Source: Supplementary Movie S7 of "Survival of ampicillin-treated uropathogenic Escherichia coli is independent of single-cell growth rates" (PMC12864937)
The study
The authors grow a clinical E. coli isolate, strain CFT073, in microfluidic chambers, film single cells before, during and after ampicillin, and ask how growth before the drug relates to each cell's fate.

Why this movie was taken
It belongs to the set in which growth is slowed with M9 minimal medium (glucose) plus a 40-fold excess of αMG, a glucose analogue the cells cannot metabolise. Cells carry YFP on a plasmid; the authors score lysis as loss of YFP fluorescence. Phase contrast and fluorescence are merged; here fluorescence appears to be red and phase green (the caption does not give the colours). The large circle is the SU-8 microchamber, the small inner circle an SU-8 pillar supporting the overlying membrane. Medium flows constantly; ampicillin (50 µg/ml, marked "AMP") is present from 03:45 to 08:45, then washed out. Arrows mark cells chosen by the authors. One frame per 5 min, about 26 h, clock in h:min. Scale bar 5 µm.

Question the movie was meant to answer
What do individual cells do before, during and after ampicillin in this medium, and what becomes of the marked cells?

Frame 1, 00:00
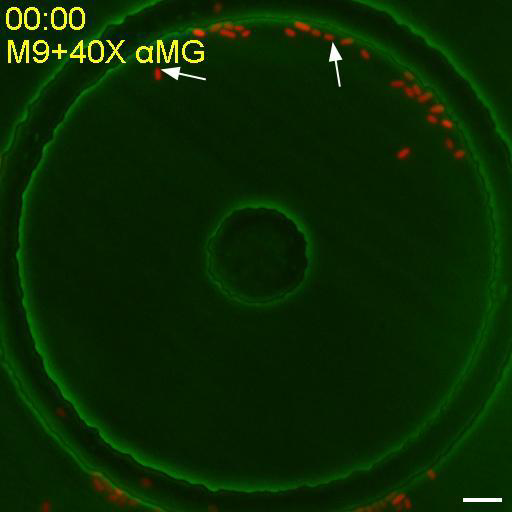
Each of these uropathogenic E. coli cells is a self-contained rod held in shape by a peptidoglycan wall, which it must cut and re-stitch to elongate and divide. Ampicillin acylates the penicillin-binding proteins that cross-link new strands. In other E. coli work, wall-cutting enzymes and futile synthesis then weaken the wall until turgor bursts the cell, and killing generally rises with growth rate. Here growth is throttled at the sugar supply: αMG competes with glucose for PTS uptake and is known to accumulate as a phosphate that cells cannot metabolise, itself a stress. The experiment asks whether slowly growing cells escape lysis, and whether growth before the drug predicts which ones do.

Ampicillin is still 3 h 45 min away. Some two dozen cells sit in the chamber, mostly singly or in loose groups along one arc of its wall, so there is ample room to grow. They are short rods, roughly 1–2 µm long, as expected of nutrient-limited E. coli, though one frame cannot give a growth rate. All the visible cells retain YFP, which reports an intact envelope but not viability or activity. One marked cell lies alone, slightly off the wall; the other belongs to the row along it. Neither looks obviously different from its neighbours.

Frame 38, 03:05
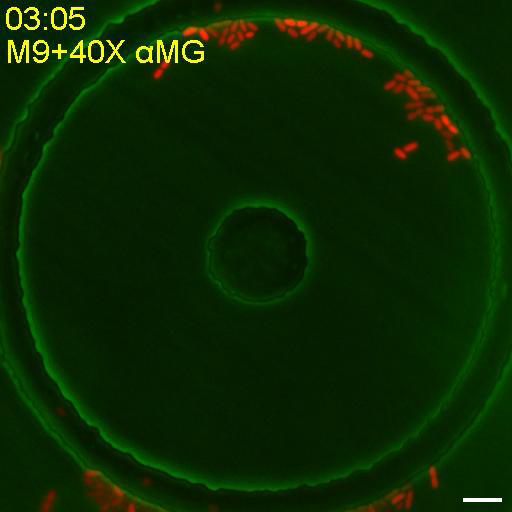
The cells are growing slowly but are not dormant: αMG has lowered sugar supply without stopping wall synthesis or division. The chamber population has roughly doubled in three hours, from about two dozen cells to around fifty. That is about one division per cell, whereas E. coli in glucose M9 without the analogue typically doubles in about an hour at 37 °C. The early part went mainly into elongation, with most of the rise in number after about 01:30. The isolated cell near the right-hand clusters lengthened until 02:05, had split by 02:35, and its daughters then swung to an angle. A wall-attached neighbour divided over the same window.

Both marked cells were growing. The isolated one elongated and now shows a gap or deep constriction. The one in the row swung from lying along the wall to standing across it by about 00:50, lengthened there, and split between 02:35 and 02:50; its two daughters now sit beside those of its neighbour. No clear YFP loss is visible. With the septal and side-wall synthases evidently working, ampicillin, due in 40 minutes, will meet active targets.

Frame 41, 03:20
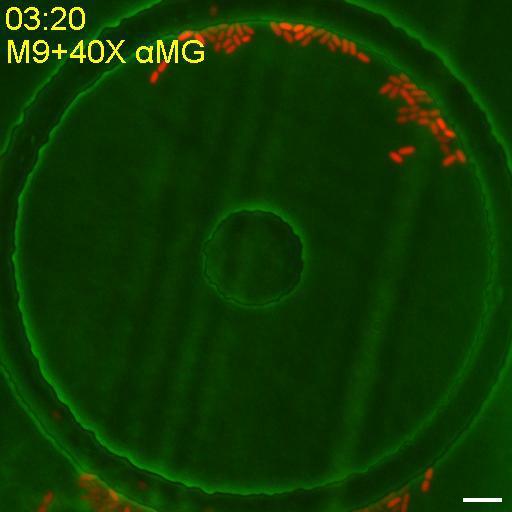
The cells are still finishing divisions, slowly, with ampicillin 25 minutes away. The isolated marked cell has reached two distinct rods, joined end to end at a narrow waist. This supports late septation there, in which the septal synthase FtsI (PBP3, a known ampicillin target) builds the new poles while amidases split the shared wall. YFP cannot show whether the two cytoplasms are already sealed off. Outside the chamber, a rod that looked undivided at 03:05 now has a gap or constriction near its middle, so it too is probably dividing.

Elsewhere the wall clusters and the angled pair of daughters keep their arrangement, with no clear rise in number. Fifteen minutes is a small part of a roughly three-hour doubling, so this does not indicate arrest. YFP dims in every cell at 03:15 through lost focus and then recovers, so no lysis has occurred.

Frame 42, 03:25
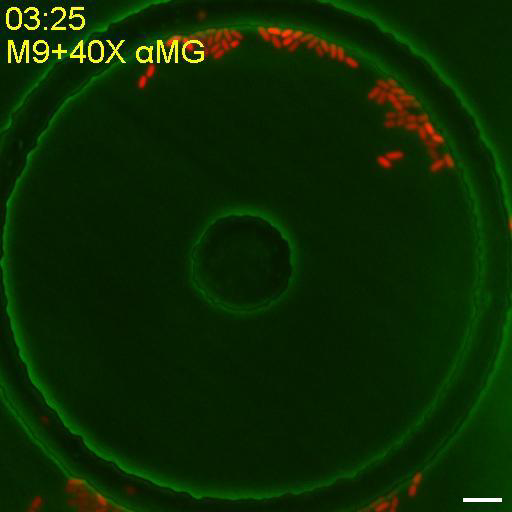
The cells continue their slow growth with the drug still 20 minutes away, and five minutes is too short for a roughly three-hour doubling to show. The wall clusters and the angled daughter pair keep their arrangement and their YFP, so no lysis or clear new division has occurred. Cells, wall and pillar all shift together, which is stage movement rather than swimming or flow displacing the bacteria.

The marked cell's two rods, now clear of the label, look separated by a fuller gap and slightly offset from one line. This fits amidases having cut most or all of the shared septal wall, leaving two daughters that can pivot independently, but the difference is close to the resolution limit. If division is complete, each daughter will meet ampicillin as a young cell early in its cycle, probably relying more on side-wall elongation than on septal synthesis. Their fates would then need to be followed separately.

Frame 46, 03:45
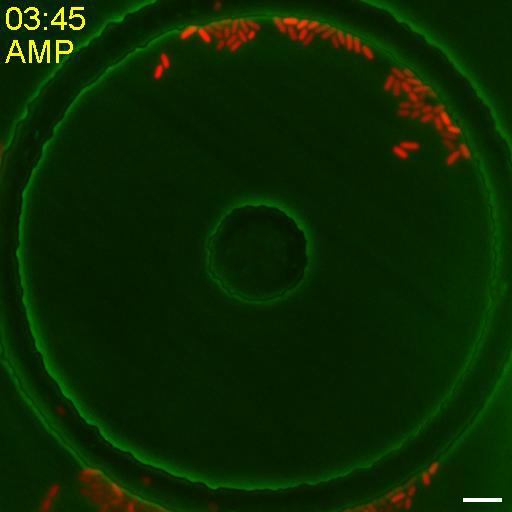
The cells reach the start of ampicillin still growing slowly and, in at least one marked lineage, freshly divided. The isolated marked cell's daughters no longer lie end to end: the upper one has swung about 30–40° and its inner pole now sits beside its sister's. This supports the earlier reading that amidases had cut the shared wall, because two rods joined by a septum could hardly fold so far. The other free pair also closes up gradually, one daughter turning until it partly flanks its sister. The turning is probably passive, driven by elongation against a sticky contact or by flow.

All the cells that can be followed keep YFP, including those the label had hidden, and the clusters gain no obvious cells in 20 minutes. No drug effect is expected yet: ampicillin must enter the chamber, cross outer-membrane porins and acylate its targets, and lysis then needs continued growth to expose the wall defects. This frame is therefore effectively the pre-drug baseline.

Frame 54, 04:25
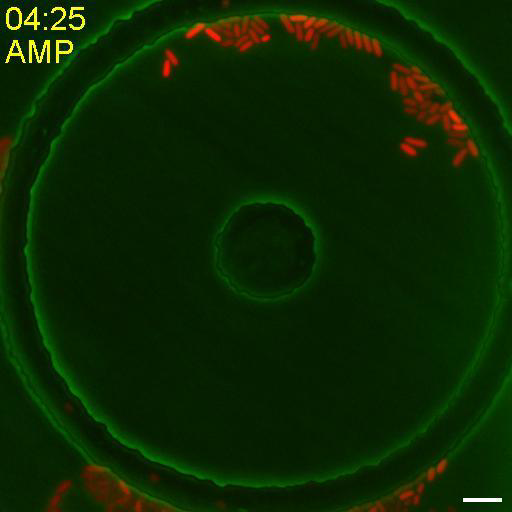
Forty minutes into ampicillin, the cells appear still to be elongating slowly, and no clear lysis has begun. The isolated marked daughters have each lengthened by perhaps 10–20%, close to what a three-hour doubling predicts, though a change this small is near the resolution limit. They have opened to a wider angle, and the free pair near the right-hand clusters has folded almost side by side. Neither shows a new constriction or the mid-cell bulge that often precedes β-lactam lysis.

Ampicillin has probably reached its targets, since its crossing of porins is usually fast. At this growth rate, however, each cell has inserted little new wall since the drug arrived, so few defects would have built up. The upper marked daughter looks dimmer than its sister but keeps its outline, so it has not lysed. A small dark gap opens within the upper right-hand cluster after about 04:05; it may be cells parting or a faint cell lost, and crowding prevents a decision. Retained YFP does not yet mean tolerance.

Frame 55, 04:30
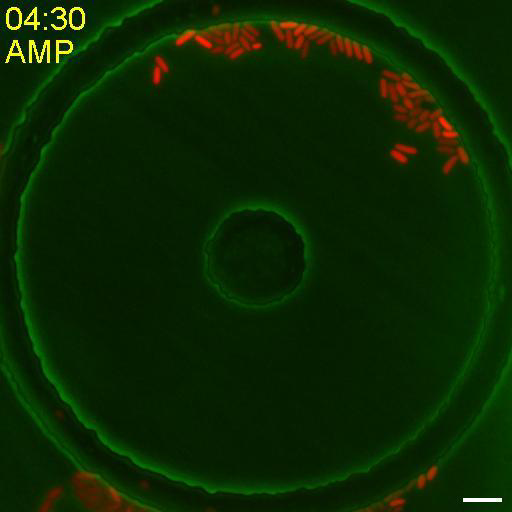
The cells pass another five minutes in ampicillin without visible lysis or division. At a roughly three-hour doubling time, each cell should lengthen by only about 2% in this interval, too little to resolve, so the frames cannot tell continued slow elongation from arrest. Every cell that can be followed in the chamber keeps its YFP and its neighbours; the whole field shifts together, so the bacteria themselves have not been displaced.

The dimmer marked daughter still holds a complete rod outline and has not faded further relative to its sister. That argues against an open envelope, since cytoplasmic YFP usually escapes within minutes once the wall fails; the difference more likely reflects focus or tilt. The dark gap in the upper right-hand cluster persists with no further loss around it, so its origin remains unresolved. Neither free pair shows a bulge, but intact YFP at 45 minutes could mean tolerance or simply wall damage still accumulating slowly.

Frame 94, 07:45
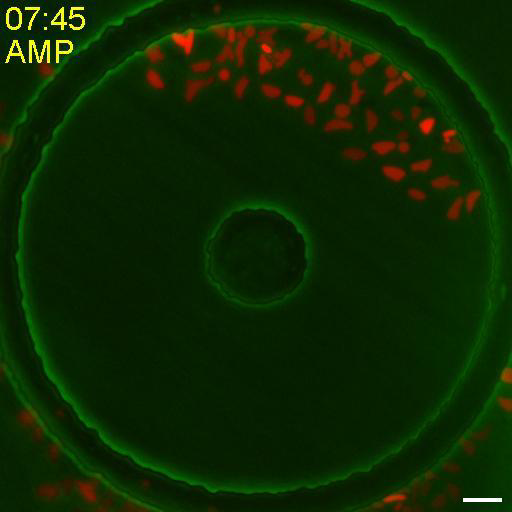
Ampicillin is now plainly acting: most cells lose the rod shape imposed by their wall, yet keep their cytoplasm. Growth continued first, the YFP area still rising at about the earlier three-hour doubling until 05:05. A cell near the right-hand clusters becomes lobed by 04:45–04:55, a cell in the wall row is round by 05:10, and by 06:40 few normal rods remain. The isolated marked cell's daughters deform in turn, the lower at 05:45 and the upper by 06:15, and both keep YFP. The free right-hand pair becomes lobed at 05:45. There is no widespread YFP loss, though isolated losses could be missed.

A few cells hold their shape. A dim rod in the wall row, which order and position trace to the second marked cell, stays narrow while the rod beside it becomes lobed. A small YFP-bright oval near the top wall and a short rod beside the upper right-hand group also keep theirs. Neighbours so close meet the same drug, so the difference probably lies in the cells.

Blocked cross-linking has probably left the other walls weakened or partly missing. Survival of such forms suggests low turgor; concentrated αMG may act as an osmoprotectant, as sucrose does for E. coli L-forms (PMC7991099). Crescents and triangles could be cytoplasm inside a swollen, unlabelled periplasm like that reported there; wider growth or flow could also separate the bodies. Retained YFP does not show that deformed cells can re-form rods.

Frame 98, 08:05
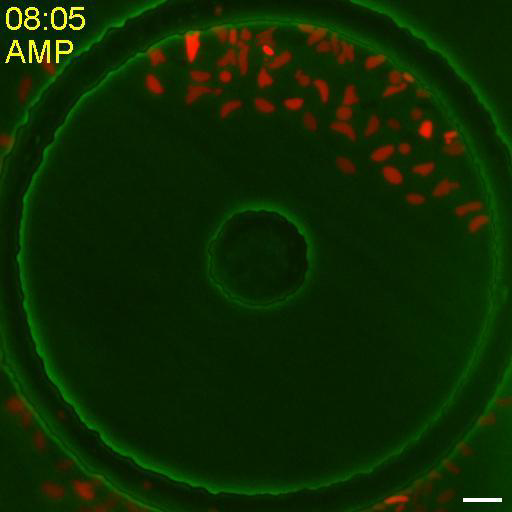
Ampicillin is now costing individual cells their envelope, while most of the deformed population still holds its cytoplasm. A round YFP body in the middle of the upper right-hand group vanishes between 07:45 and 07:50 and does not reappear nearby. That abruptness fits lysis of a spheroplast-like cell, though being carried away by flow is possible. A small, faint body farther along the group fades out over the following 15 minutes, more like slow leakage or drift out of focus.

Neighbours of the lost body turn as it disappears, and other cells at the inner edge and far end of the arc swing or shift within single frames. Crescents and half-moons keep their size and spacing while they rotate. This modestly supports cytoplasm lying to one side of a rounder, unseen envelope that can roll, and a burst envelope would free space for such turning. No cell visibly regains a rod or divides, as expected with cross-linking still blocked.

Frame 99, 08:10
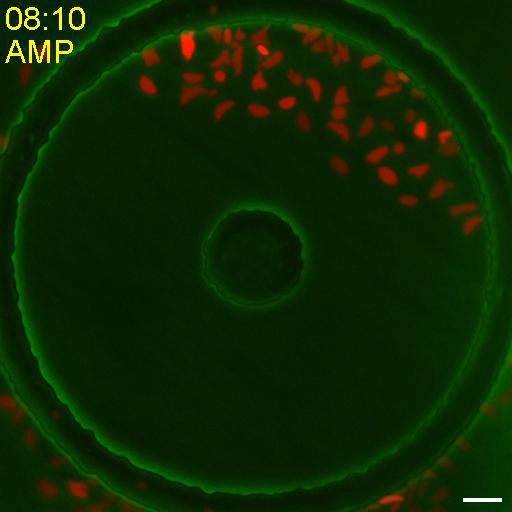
The deformed cells mostly hold their cytoplasm through another five minutes of ampicillin, with no new abrupt YFP loss and no division or return to a rod. Once the shared stage shift is discounted, most bodies stay in place, including the crescent and round body stacked in the right-hand group.

The exceptions are local. Along the inner edge, a half-moon with its flat side toward the wall turns into a tilted oval, while its neighbour slips roughly half a micrometre toward the pillar. The bright wedge at the wall becomes blunter, which may be a similar roll or a focus change. These movements fit cytoplasm carried within rounder, unseen envelopes that roll against each other, but flow could also move loosely held cells.

A second faint body in the right-hand group, near where the other faded, dims slightly further without vanishing, suggesting slow leakage or focus drift rather than bursting.

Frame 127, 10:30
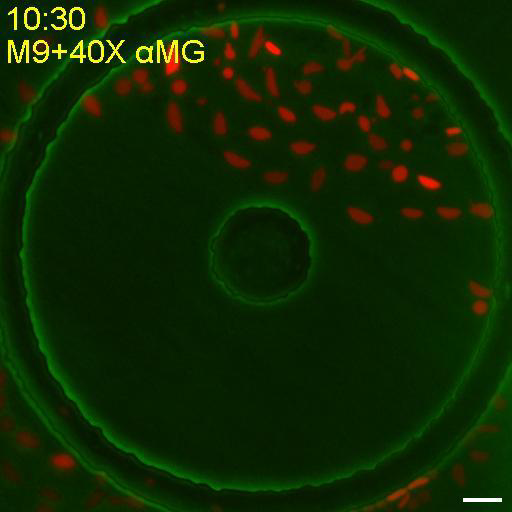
Removing ampicillin at 08:45 has not yet started regrowth in numbers. Most cells remain wall-damaged but intact, still roughly fifty to sixty YFP bodies with no wave of lysis, though single losses could be missed. Ampicillin acylates its targets covalently, so recovery probably needs newly made PBPs and a rebuilt wall, which scarce sugar would slow.

A few cells have come through as rods. The dim row rod, probably from the second marked cell, stands against the wall about 2 µm long. The YFP-bright oval near the top wall and the short rod beside the upper right-hand group are both lengthening. None has divided yet. A two-lobed body at the right-hand wall loses one lobe around 10:00 and is left as a short rod.

In the isolated marked lineage, the lower daughter is now a half-moon that slides along the wall. The upper one, partly hidden by the label after 08:50, is probably the lobed body that emerges by 09:55; by 10:30 it is drawing apart into a round part and a small irregular part. Elsewhere the population keeps spreading until its inner edge nearly reaches the pillar, many lobed bodies smooth into ovals and half-moons, and one round body turns into a crescent, which supports caps rolling inside larger, unseen envelopes. Flow contributes too: one cell travels about 10 µm along the wall and a second follows.

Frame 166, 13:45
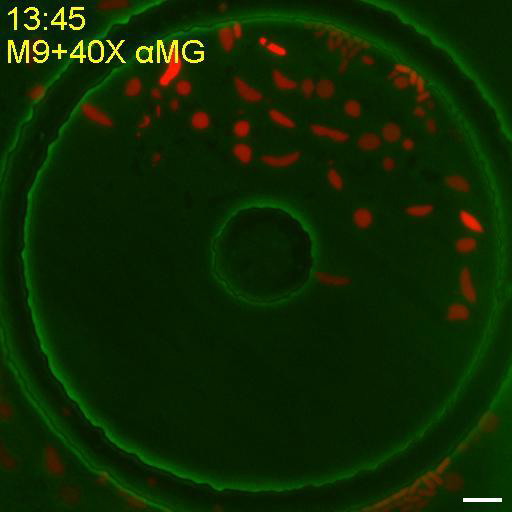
A minority of cells has resumed rod-shaped growth and division within five hours of washout, and one wall-damaged lineage is rebuilding the shape. The short rod beside the upper right-hand group becomes two by 11:35 and a chain of about five by 13:45. The dim row rod, probably a daughter of the second marked cell, divides by 11:45 and founds a small cluster. Both kept a rod or compact form through the drug, so their walls were probably never wholly lost. They double in under two hours, faster than before the drug. The YFP-bright rod near the top wall is slower: it stretches to about 3 µm and pinches off a small daughter only near 13:45.

Near the left-hand wall a different route opens. The small irregular part of the lobed body, probably the upper daughter of the isolated marked cell, is free by 10:40, draws out into a thread about 2 µm long by 10:55 and 3 µm by 12:05, and splits in two around 12:30. That suggests side-wall synthesis imposing width again on a damaged cell, as reported when E. coli L-forms revert after penicillin is removed (PMC7991099). In the row, a lobed body parts in two at 11:20–11:25 without forming rods there.

The swollen bodies become fewer, and dark patches without YFP between them may be lysed ghosts, though flow also displaces cells. An isolated wall rod stays undivided, then disappears after 13:10, so rod shape alone does not guarantee recovery.

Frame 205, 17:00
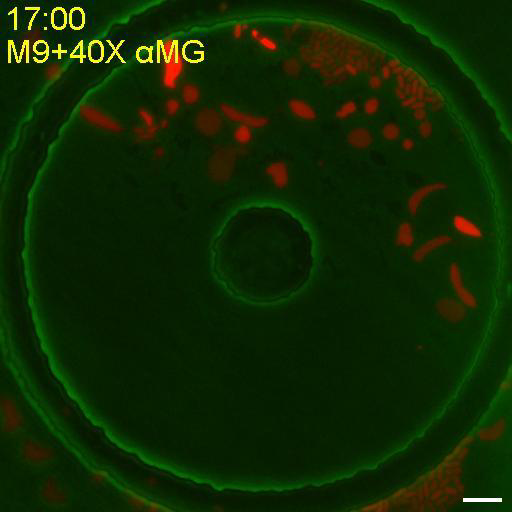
The population has split into two fates: rods rebuild colonies while many wall-damaged cells fail. The rod lineages at the wall have grown into packed microcolonies, the one beside the upper right-hand group rising from under ten cells to a few dozen. That is roughly two doublings in 3 h 15 min, consistent with the earlier rate. The thread-derived cells near the left-hand wall, probably of the isolated marked lineage, are still partly irregular: a curved cell and thin rods gather by 15:35 and form a small bundle of dividing rods by 17:00. This is a slower recovery, delayed by rebuilding shape first.

Several swollen cells instead turn suddenly from compact, bright bodies into larger, fainter discs. One does so between 14:50 and 15:20; another, near the pillar, first becomes hooked and lobed, then spreads by 17:00. Probably the inner membrane ruptures and YFP fills the wider outer envelope, which would fit the crescent-in-envelope reading; rapid swelling or a cap seen face-on are alternatives. One such disc later fades away. If they are ruptured, faint YFP may mark cells already dead, so lysis scored by complete loss could lag behind death. Other crescents lengthen and curve without re-forming rods.

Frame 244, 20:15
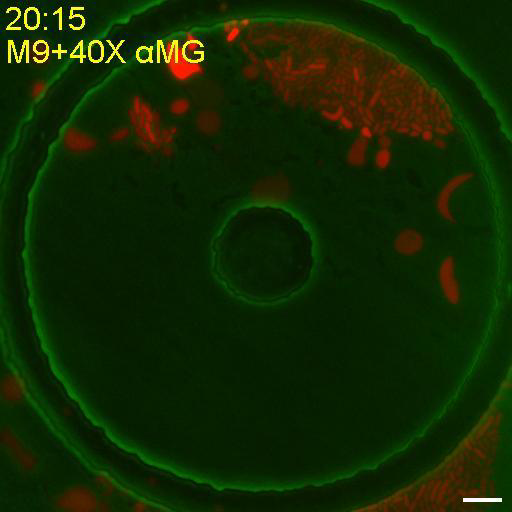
Wall-damaged cells keep dying 8–11 h after washout, while rod lineages take over the chamber. The two wall microcolonies merge into one packed sheet whose area roughly quadruples, a doubling time near one and a half hours or slightly more. The thread-derived rods near the left-hand wall become a bundle of long, parallel cells, so that lineage has regained regular width and growth.

Several swollen cells are active before they fail. The body above the pillar goes from lobed to branched, then to two lobes joined by a neck, before spreading into a faint disc between 19:10 and 19:40. A neighbour becomes two-lobed, dims and is nearly gone within an hour. Probably they make membrane and cytoplasm but fail to impose a rod shape or complete division, as in wall-deficient L-forms, and then rupture.

The spindle against the left-hand wall, probably the lower daughter of the isolated marked cell, lengthens and then parts between 19:35 and 19:45 into a round body at the wall and a small elongated one, both keeping YFP. Its sister's line thus makes rods while it remains a soft sac. Other crescents and spindles vanish outright, through lysis or flow. The remaining swollen cells beside the colony are probably pushed aside by its growth.

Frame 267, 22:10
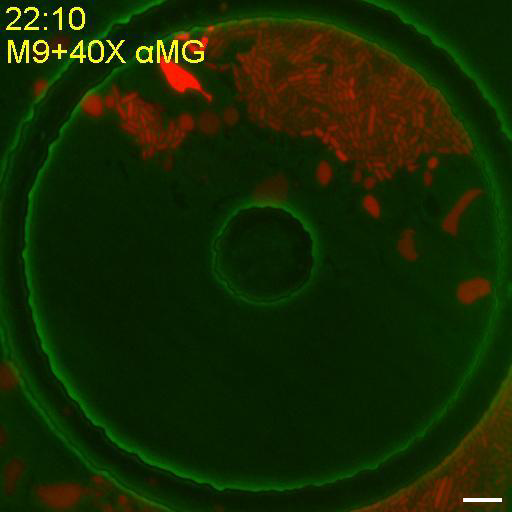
The surviving rod lineages keep rebuilding a population, while swollen cells persist and reshape without visibly regaining rod form. The wall sheet expands by about two-thirds, slower than before, possibly because cells are lost to flow or crowded out of the layer. The left-hand bundle roughly doubles in area and now consists mostly of short, distinct rods rather than long threads. This fits division catching up with elongation there.

The intensely YFP-bright cell near the top wall stretches and sends out a narrow tail from about 20:55, resembling the tubular extensions of L-forms; flow pulling on a soft membrane could also draw it out. On the right, a round body enlarges and fades to a disc by 20:35, then acquires a notch near 21:20 and draws back to a crescent by 22:10. A ruptured cell would hardly regain such a sharp edge, so some faint discs are probably intact cytoplasm spread thin or a cap seen face-on. A neighbouring crescent shifts toward the wall, rounds up and becomes two-lobed. Only the faintest disc clearly disappears, consistent with leakage.

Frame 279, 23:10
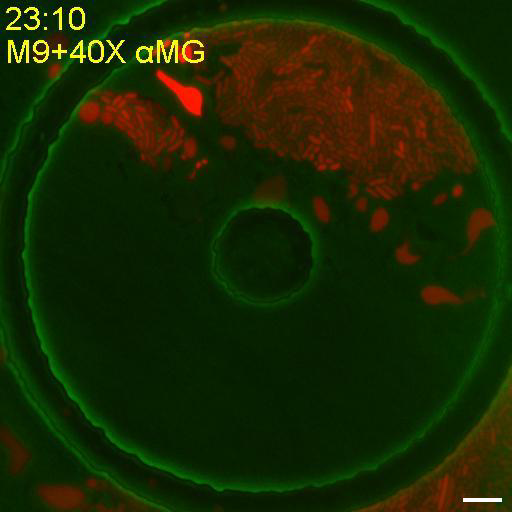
Wall-damaged cells are now deforming like soft membrane sacs, and one sheds part of itself. The intensely YFP-bright cell near the top wall keeps its narrow tail until 22:30; by 22:35 the tail is gone, and a string of small YFP beads lies just beyond its former tip. The beads probably come from the tail, pearling and pinching off as a membrane tube under tension can. They keep their YFP while drifting to the left-hand bundle, so they resealed, but whether any carries a chromosome is unknown. L-forms proliferate by a similar extrusion and fragmentation, without the division machinery. The parent then narrows at its wall-facing end.

On the right, one body moves away from the wall trailing a thin tail, and crescents become comma-shaped. Flow pulling on anchored membranes could do this, as could excess membrane synthesis. One faint disc beside the bundle vanishes between 22:10 and 22:15, suggesting lysis or detachment. The rod sheet expands by roughly a quarter, so regrowth continues.

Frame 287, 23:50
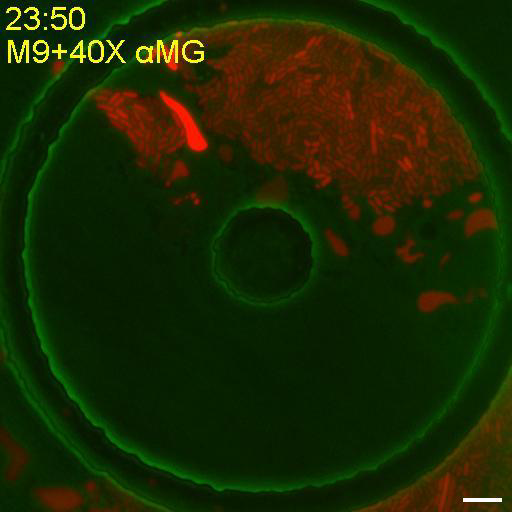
Soft, wall-damaged cells keep reshaping and shedding pieces without regaining rods. The intensely YFP-bright cell stretches gradually from a club of about 8 µm to a thinner, curved form of 9–10 µm, its broad end shifting toward the pillar and narrowing. YFP stays strong and no new bead leaves it, so this looks more like redistribution of contents within an intact membrane than rapid growth; flow or squeezing between the two rod colonies could draw it out. The earlier beads rearrange but show no clear growth.

On the right, the wall body's thin tail parts from it between 23:15 and 23:25 and stays behind as a small YFP piece while the body rounds up, a second case of a drawn-out tail coming off; a comma-shaped neighbour becomes branched. Two swollen cells beside the left-hand bundle vanish together between 23:45 and 23:50, which favours detachment by flow over two coincident lyses. The larger one at the wall is probably what remained of the isolated marked cell's lower daughter. The rod sheet advances toward the bright cell and displaces swollen cells near the pillar, so regrowth continues.

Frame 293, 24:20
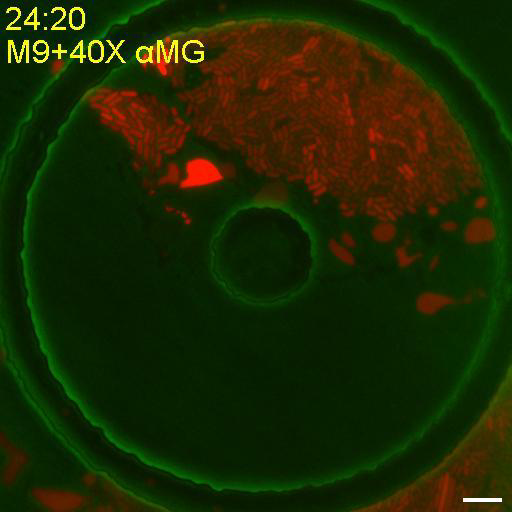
The intensely YFP-bright cell behaves as a soft sac under tension or squeeze, not as a walled rod. It draws its thin end toward its bulb by 23:55, and by 24:00 it has collapsed from about 9 µm long into a compact triangle just outside the gap between the two rod colonies. After that it only rounds into a notched half-moon about 5 µm across. Most of the change takes five to ten minutes, far too fast for growth, and YFP and projected area stay roughly constant, so contents were redistributed without lysis. Probably the expanding colonies squeezed it out, or an anchored tip let go. Its flat side again fits cytoplasm confined within a larger, unseen envelope, and the retraction weakens any reading of its earlier lengthening as growth.

On the right, the wall body rounds up and its branched neighbour simplifies, while the rod sheet advances slightly and pushes swollen cells toward the pillar. The beads realign without clear growth.

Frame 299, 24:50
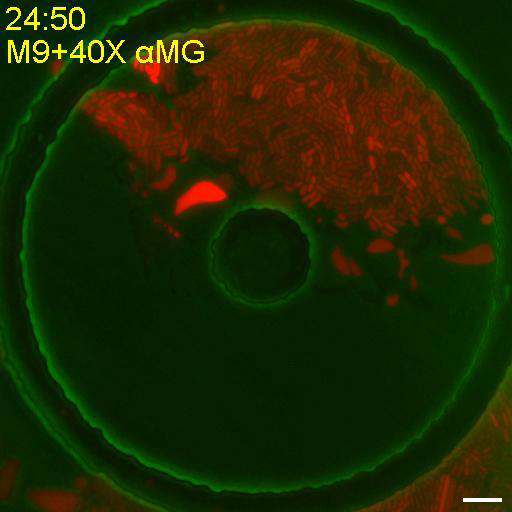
Wall-damaged cells stay soft and easily deformed, while the rod colonies close in around them. The intensely YFP-bright cell loses its notch by about 24:30, then draws one end gradually into a taper, changing from a half-moon of 5–6 µm to a curved teardrop of about 7 µm. Its YFP stays strong and no bead pinches off. Because it stretches again in open space outside the gap, squeezing between the colonies is not required; flow, a sticky contact or internal membrane tension could suffice. Its drift toward the pillar fits pushing by the expanding rods, which have narrowed the gap between sheet and bundle.

On the right, a tailed body vanishes between 24:20 and 24:25, through detachment or lysis. The round body at the wall stretches steadily into a spindle pointing toward the pillar, and its branched neighbour is drawn into a thin strand with a swollen lower end. At 24:50 that swelling is gone and a small round YFP piece lies just beyond, so it was probably pulled or pinched off. None of these swollen cells re-forms a rod here.

